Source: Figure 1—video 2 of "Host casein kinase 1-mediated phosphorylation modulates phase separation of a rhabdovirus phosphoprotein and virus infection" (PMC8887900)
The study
The authors work on barley yellow striate mosaic virus (BYSMV), a plant rhabdovirus. They express its phosphoprotein (P) in plant cells and examine the physical properties and behaviour of the bodies that contain it.

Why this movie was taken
It is a fluorescence recovery after photobleaching (FRAP) test on granules of GFP-P in living leaf epidermal cells of Nicotiana benthamiana, 2 days after agroinfiltration. Green is GFP fused to wild-type BYSMV P. According to the methods, leaves were treated with latrunculin B (actin-depolymerizing) 3 h before FRAP to limit granule movement, and granules were bleached three times with a 488 nm laser at full power. Single-panel confocal time-lapse; the label reads 'BYSMV GFP-P In vivo'. The printed clock runs from 0 to 1 min 27 s in the frames supplied; in vivo videos were taken at 3–5 s intervals. Scale bar 2 µm. Which granule is bleached, and when, is not stated.

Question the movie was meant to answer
What happens to the GFP-P signal of a granule after it is photobleached, and over what time?

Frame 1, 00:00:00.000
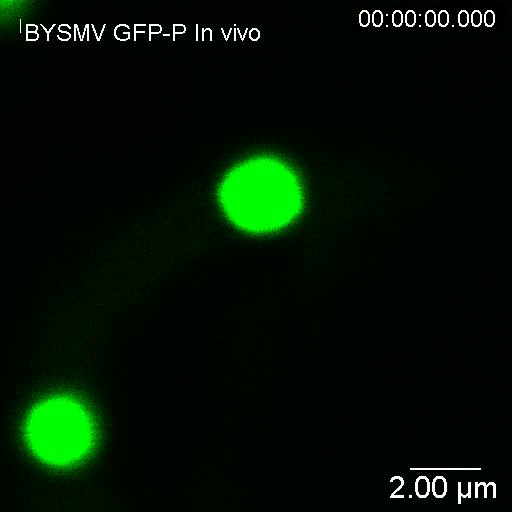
The viral phosphoprotein P has gathered into dense, rounded granules in a leaf epidermal cell, and none of them looks bleached yet. BYSMV is a cytorhabdovirus, which replicates in the cytoplasm. In rhabdoviruses generally, P links the polymerase L to the nucleoprotein-coated RNA and keeps new nucleoprotein soluble, and in several related viruses it helps build the inclusions where RNA is made. Here GFP-P is expressed by agroinfiltration, so the granules need not be working replication sites.

Two granules, about 2.3 and 1.9 µm across, are in view, with the edge of a probable third at the field's corner. A very faint curved band of GFP-P runs between the two, probably the thin layer of cytoplasm squeezed beside the vacuole, holding a dilute pool of P. The contrast shows that P strongly prefers the granules, although their signal is saturated, which hides internal structure and the true concentration ratio. Their near-round outlines fit liquid droplets shaped by surface tension, but a solid aggregate can also be round.

Bleaching will test this: refilling would require unbleached P to enter from the cytoplasm or, if part of the granule is spared, to mix within it. Latrunculin B should limit actin-driven drift, and an unbleached granule can serve as a control.

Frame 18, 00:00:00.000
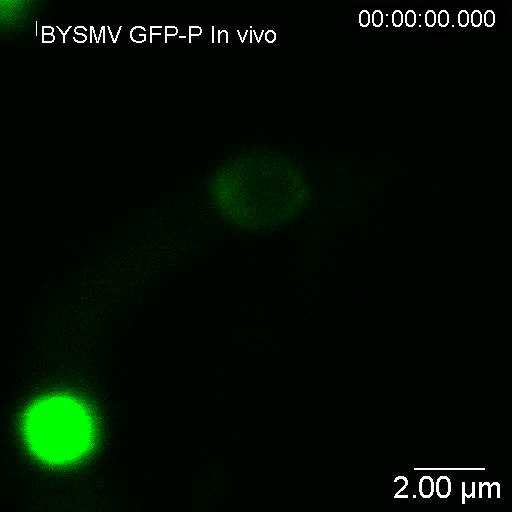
The laser has destroyed most of the GFP fluorescence in the larger granule, so the clock's zero appears to mark the bleach. At least nine tenths of the displayed signal is gone from its interior. Its P protein is probably still there, only dark: bleaching destroys the fluorophore, and a faint body remains at the same place with a rounded outline. The neighbouring granule stays saturated, which makes it a usable control, although saturation could hide a modest loss.

What signal remains is weakest in the middle and stronger around the rim, especially on the side nearest the faint cytoplasmic band. The edge may simply have been bleached less than the centre, or fresh GFP-P may already have begun entering from the cytoplasm during the short gap before this image; one frame cannot separate these. With nearly the whole granule dark, little bright P is left inside to redistribute, so substantial recovery would have to come mainly from exchange with the dilute cytoplasmic pool.

That pool also dims, by roughly a fifth about 2.5 µm from the granule and by only about a twentieth twice as far away. The bleach therefore probably removed some nearby dilute P as well, though a slight change of plane could contribute, and most of the band survives as a source.

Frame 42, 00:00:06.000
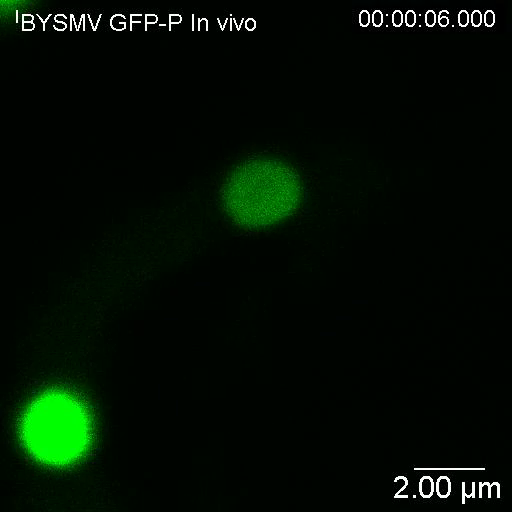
Unbleached P protein is now filling the bleached granule, and it reaches the whole of it within seconds. By about 3 s the dark centre has filled in, and by 6 s the whole granule is about 40% brighter again and nearly even. Edge-to-centre mixing alone would level the signal without raising the total, so the overall gain implies that bright P came from outside the imaged plane: from the cytoplasm, or from less-bleached parts of the granule above and below. The even fill argues against a rigid aggregate. It suggests that P crosses about 1 µm in a few seconds, held only by short-lived contacts, unless much of it arrived from above and below. In rabies virus Negri bodies, by comparison, bleached P returned first at the edge and evened out only after about a minute (PMC5498545).

Recovery is still partial, since the granule remains much dimmer than its saturated neighbour, which shows no visible loss.

The broad outline of about 2.9 µm seen just after bleaching was traced by dim light at the edge around a darkened centre. The refilled granule, about 2.3 by 1.9 µm, therefore does not show that it deformed and relaxed.

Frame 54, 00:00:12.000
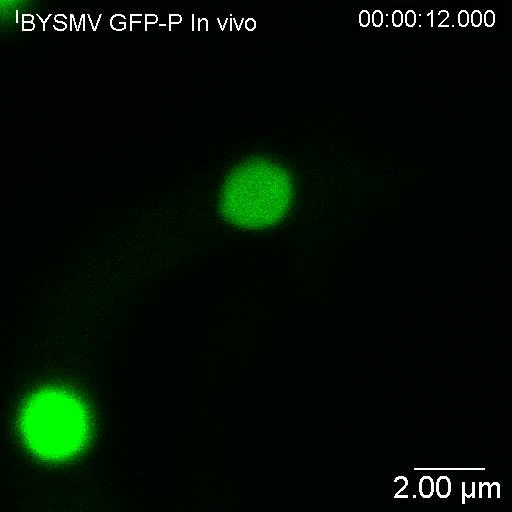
Unbleached P keeps entering the bleached granule, which is about half as bright again at 12 s as at 6 s, with an intermediate level at 9 s. The signal rises almost evenly from edge to centre, with no bright front moving inward. Slow diffusion inside the granule is therefore unlikely to set the pace, because models of that case predict a marked edge-to-centre gradient (PMC13645380). Supply through the dilute cytoplasm, entry at the surface, or release and rebinding of P throughout the granule could each be the slower step, and all would look even. Exchange with spared P above or below the imaged plane could still contribute.

The granule also becomes a little rounder, from about 2.3 by 1.9 µm to about 2.1 by 1.9 µm. That fits a soft droplet pulled round by surface tension, although tilt or a focus change is possible. Its mean width falls by only about 4%, too little for compaction alone to explain the brightening.

Recovery remains incomplete: the neighbouring granule is still saturated, so any P it gives up to the shared pool would be hidden.

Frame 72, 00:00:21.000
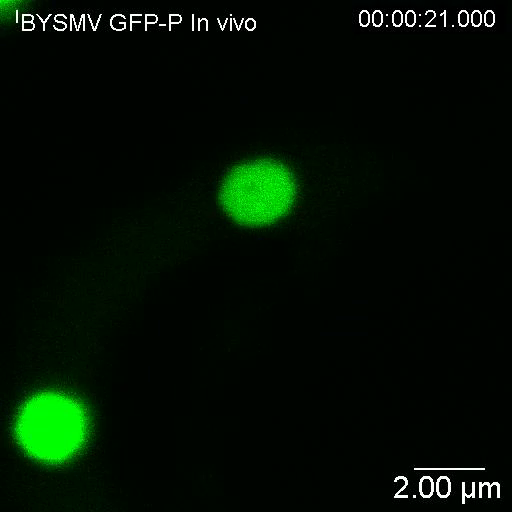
Unbleached P continues to replace or join the bleached P in the granule, which brightens at each step from 12 to 21 s. The gain is gradual compared with the first few seconds, when the dark centre filled in. It remains nearly uniform across the granule, which again fits fast internal mixing fed by a slower supply, probably the dilute cytoplasmic pool that persists as a faint band beside it. The granule is still dimmer than its saturated neighbour, so exchange has not finished.

A small, slightly dimmer patch sits off-centre at 18 and 21 s. It could be a P-poor pocket or trapped cell material, but its contrast is too low to tell.

The granule is now about 2.2 by 1.9 µm, so the rounding I reported at 12 s was not a lasting relaxation. A soft body nudged by moving cytoplasm, or a slight tilt or focus change, could explain this. Both granules shift only about 0.1 µm, consistent with latrunculin B limiting movement.

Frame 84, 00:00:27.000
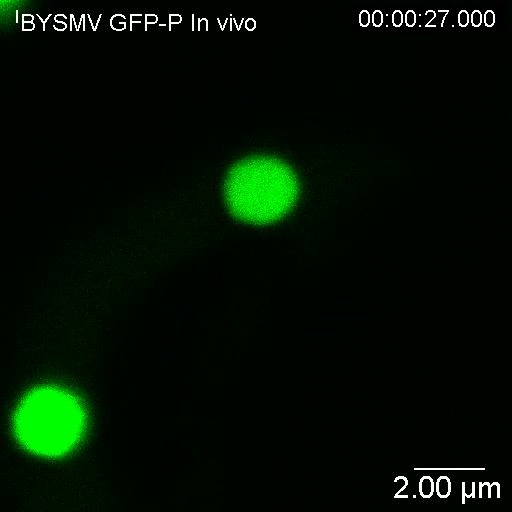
Unbleached P keeps replacing or joining the bleached P in the granule, which brightens again at 24 s and 27 s and is still dimmer than its saturated neighbour. The gain stays nearly even from edge to centre, as before. The faint cytoplasmic band beside the granule, which dimmed with the bleach, is back near its original level by 24 s, so the local dilute pool has probably been resupplied from farther along the cytoplasm.

The dimmer off-centre patch is as clear at 24 s as at 21 s, about 7% below its surroundings, and can no longer be made out at 27 s. If it was a P-poor pocket, it has filled in, merged with the rest or moved out of the imaged plane; a fixed inclusion would have to have shifted out of focus or been masked by the rising signal.

The granule is rounder again, about 2.1 by 1.9 µm. Repeated small changes in outline suit a soft body, but the two granules also shift by about 0.1–0.2 µm, so slight movement through the focal plane could produce both the shape change and the patch's loss. Latrunculin B has limited the motion without abolishing it.

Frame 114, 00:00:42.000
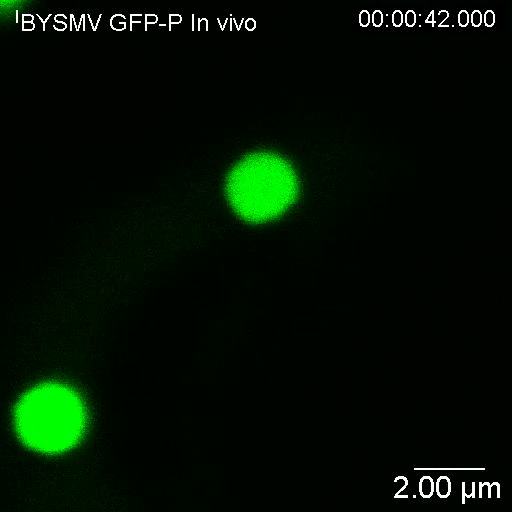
Unbleached P has now replaced or joined enough of the bleached P to bring the granule's interior close to its saturated neighbour's by 42 s, with a slightly dimmer, grainy texture still showing. Its P is therefore mostly not locked in a solid core. The gain is slowing: the interior passed half the display ceiling at about 8 s, and the early rise follows a time constant of roughly 13 s. The original signal lay at or above that ceiling, so half-recovery took at least about 8 s.

Recovery is probably incomplete. The soft, unsaturated fringe, which display clipping does not hide, gives the granule a width of about 2.3 µm, against about 2.7 µm before bleaching and 2.4 µm for the neighbour. Fewer bright molecules would narrow it, although a smaller cross-section through the granule could do the same.

The half-height width stays near 2.0 µm while the signal rises, which favours exchange of bright for dark P over net addition. The faint cytoplasmic band holds close to its original level, so the dilute pool is probably being replenished from the wider cytoplasm or from other granules.

The unbleached neighbour briefly looks flattened on one side at 33 s, then round again. Such outline changes therefore need not result from bleaching, which weakens my earlier reading of them as signs of softness.

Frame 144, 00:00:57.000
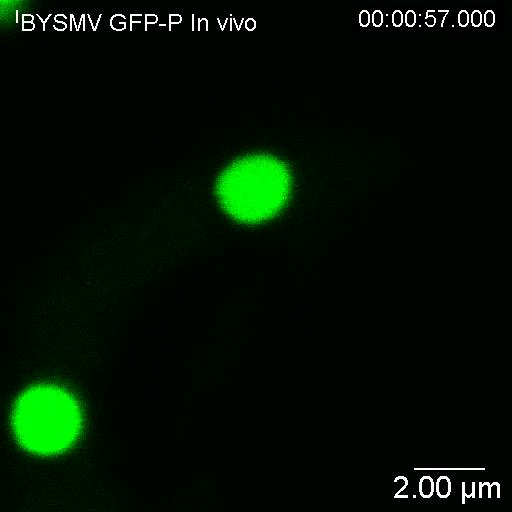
Exchange between the granule and the unbleached pool has now brought its interior almost to the display ceiling. The slightly grainy texture still seen at 42 s fades over the next several seconds, and by 57 s the interior is nearly as even as its saturated neighbour's. No persistent dark core remains, so a large immobile fraction confined to the centre is unlikely. Immobile bleached P scattered among mobile P could still be hidden. The fully saturated core is still narrower than before bleaching, about 1.5 against 2.0 µm, and so is the soft fringe around it. The granule therefore probably still holds less bright P than it did at first, unless it now lies at a slightly different depth.

The granule stays about 2.1 by 1.9 µm, so replacement of dark P by bright P remains a better explanation than growth.

It also moves about 0.2 µm toward the cytoplasmic band while its neighbour moves only about 0.1 µm, so shared sample drift cannot explain all of the motion. Slow residual cytoplasmic movement probably contributes. Its slightly skewed outline at 57 s may reflect that movement rather than any internal change.

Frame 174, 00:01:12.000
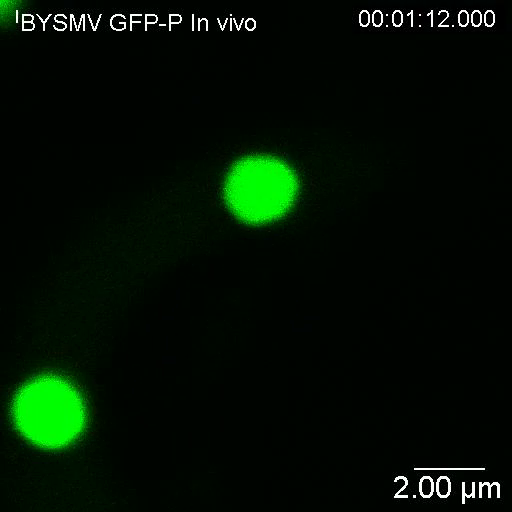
The interior of the bleached granule now sits at the display ceiling like its unbleached neighbour's, and holds there from 57 to 72 s with no dark core. Its edge tells a different story: the saturated core is about 1.6 µm across, against about 1.7 µm in the neighbour and 2.0 µm before bleaching, and the soft fringe has barely widened since 42 s. Exchange has therefore nearly levelled off, probably short of the original amount of bright P. Continued swapping of bright P for bright P would be invisible, and clipping still prevents a recovered fraction. The faint cytoplasmic band persists, so the dilute pool that probably supplied the granule has not visibly run down.

The granule's skewed outline at 57 s has become rounder, which supports a passing effect of movement, although a soft droplet relaxing would look similar. It wobbles back away from the band by about 0.2 µm, while the neighbour stays nearly still until about 66 s and then shifts a similar distance toward the band. These separate motions fit weak local cytoplasmic movement remaining after latrunculin B rather than whole-sample drift.

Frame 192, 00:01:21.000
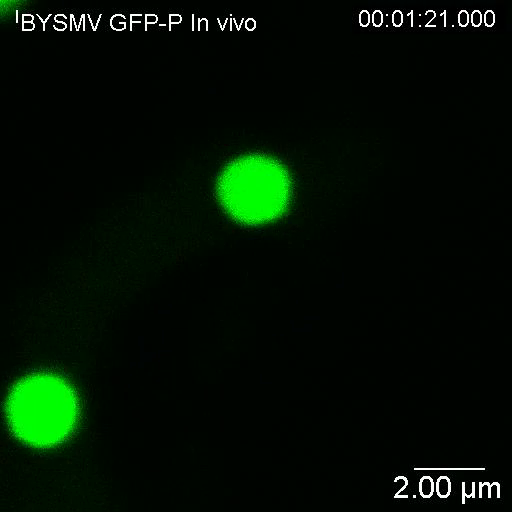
Exchange with unbleached P has left the once-bleached granule's interior as bright as its neighbour's on this display. It stays that way from 72 to 81 s, with no dark core reappearing. Its saturated core and soft fringe remain narrower than before bleaching, so the restored signal is stable but probably not complete. The granule keeps the same width, about 2.0 µm, and does not grow. Turnover of P probably continues, but it cannot be seen now that both interiors are clipped. The faint cytoplasmic band is still present, so a dilute pool of P persists beside them.

Both granules end up shifted by about 0.2 µm in the same direction, though not in perfect step. This tempers my last note: some of the motion may be sample drift, or flow of the whole cytoplasmic layer, on top of local movement. The unbleached neighbour is slightly elongated at 75 and 78 s and rounder by 81 s. Surface tension could restore it, but motion during scanning would look the same.

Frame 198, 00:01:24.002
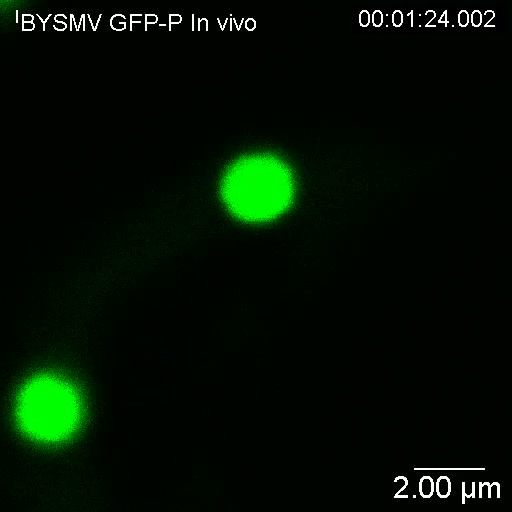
Both granules keep their GFP-P and still fill the display range at their centres, so the recovered state persists and any continuing exchange with the cytoplasm stays hidden.

What changes is the position of the cytoplasm that carries them. The unbleached granule nearest the field's edge moves about 0.2 µm, its saturated core shrinks from about 1.75 to 1.5 µm, and a wider soft halo appears around it. A narrower core with a broader halo is what a sphere slipping out of the focal plane would give, so this is probably movement in depth, not P dissolving into the cytoplasm. The bleached granule shifts only about 0.1 µm and keeps its saturated core, but its soft fringe widens too. The partial granule at the corner loses about a third of its signal, and the faint band of dilute P changes its course slightly. These changes arrive together, so the cytoplasmic layer has probably tilted or moved in depth. This strengthens the caution that the earlier small changes in outline cannot be taken as evidence of liquid softness, and it makes fringe width an imperfect guide to how much P has returned.

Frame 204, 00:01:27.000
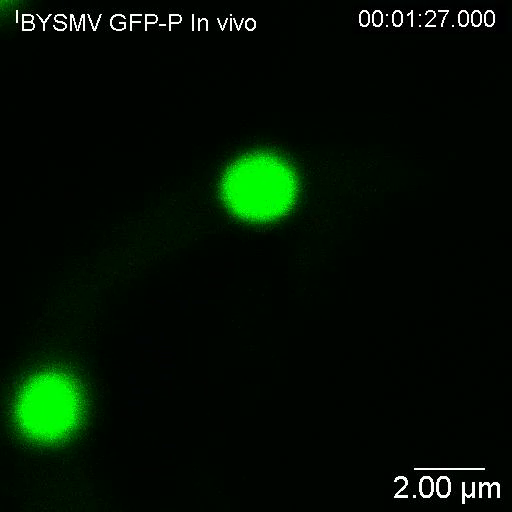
Both granules still hold dense GFP-P at the display ceiling, and ongoing exchange with the cytoplasm remains invisible. The unbleached granule keeps its soft halo and its saturated core narrows a little more, to about 1.4 µm; the bleached granule's fringe widens slightly again while its core stays about 1.6 µm, short of the 2.0 µm before bleaching. Continued movement in depth explains these small changes better than P dissolving away, since the corner granule stays dim as well.

Across the movie, the bleached granule filled in evenly within seconds, passed half the display ceiling at about 8 s and approached its neighbour's displayed brightness in about 40 to 60 s, without growing. P is therefore probably mobile and exchanges with a persistent dilute pool, as expected of a liquid-like condensate and hard to reconcile with a mostly rigid aggregate. P binding reversibly to clustered sites could recover in the same way, because whole-body bleaching does not tell the two apart (PMC9758202). Recovery is probably incomplete, but saturation and the change in depth prevent a recovered fraction. No fusion was seen, so mobility is the firmer conclusion.

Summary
BYSMV P, expressed as GFP-P, concentrates in round cytoplasmic granules about 2 µm across. A faint curved band of GFP-P beside them is probably dilute P in the thin cytoplasm around the vacuole. At the clock's zero, bleaching removed at least nine tenths of the larger granule's displayed signal and dimmed the nearest part of the band by about a fifth, while the neighbouring granule stayed bright. The dark centre filled in by about 3 s. The signal then rose almost uniformly, ever more slowly, passing half the display ceiling at about 8 s and nearing the ceiling at 42–57 s, where it stayed to 87 s. The band beside the granule regained its level by about 24 s. The granule did not grow as it brightened, so bright P probably replaced dark P, with the cytoplasm as the likely source. Its soft fringe stayed narrower than before bleaching, so recovery was probably incomplete. Both granules moved only slightly, consistent with latrunculin B limiting transport. Late changes in both granules' fringes and dimming of the corner granule probably reflect movement in depth.

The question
The bleached granule recovers much of its GFP-P signal, mostly within about 40–60 s. The image just after bleaching shows the loss; 3–6 s show the centre filling; 12–42 s show the slowing rise; 57–87 s show the apparent plateau. Before clipping, the rise follows a time constant of roughly 13 s. Because the pre-bleach signal lay at or above the display ceiling, half-recovery took at least about 8 s. Saturation hides the pre-bleach level and any loss in the neighbour's core, so no recovered fraction can be read. The saturated core returned to only about 1.6 µm from 2.0 µm, which points to incomplete recovery, although a change in depth could contribute. In rabies virus Negri bodies, P recovered to about 78% after 2 min (PMC5498545). The result shows that much of the P is mobile and supports a liquid-like body. Mobility alone does not prove liquidity, because P binding reversibly to clustered sites can recover similarly (PMC9758202), and no fusion was seen here.

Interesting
1. The granule brightened evenly while its total signal rose over tens of seconds. Slow internal diffusion should leave an edge-to-centre gradient, so supply, surface entry or rebinding throughout the granule may set the pace (PMC13645380). In the study's in vitro FRAP movie, a bleached spot about 1 µm wide inside a droplet refills over minutes and stays slightly dim after 6 min, so P may be more mobile in the cell, or P from above and below the plane may have helped here. I am moderately sure. Compare half-granule with whole-granule bleaching, unsaturated and in three dimensions, across granule sizes.

2. The dilute band dimmed most near the bleached granule and regained its level by about 24 s while the granule was still refilling. The wider cytoplasm, or other granules, may buffer this pool. I am moderately sure of the dip, which is small, and less sure of the source. Bleach the cytoplasm repeatedly and measure loss from distant granules, or photoactivate P in one granule and follow its spread.

3. The unbleached granule moved about 0.5 µm between 12 and 87 s, against about 0.2 µm for the bleached one. Residual flow, remaining actin or microtubules could move granules locally. I am fairly sure they moved differently, but unsure why. Track granules with actin and microtubule markers, adding oryzalin to depolymerize microtubules.

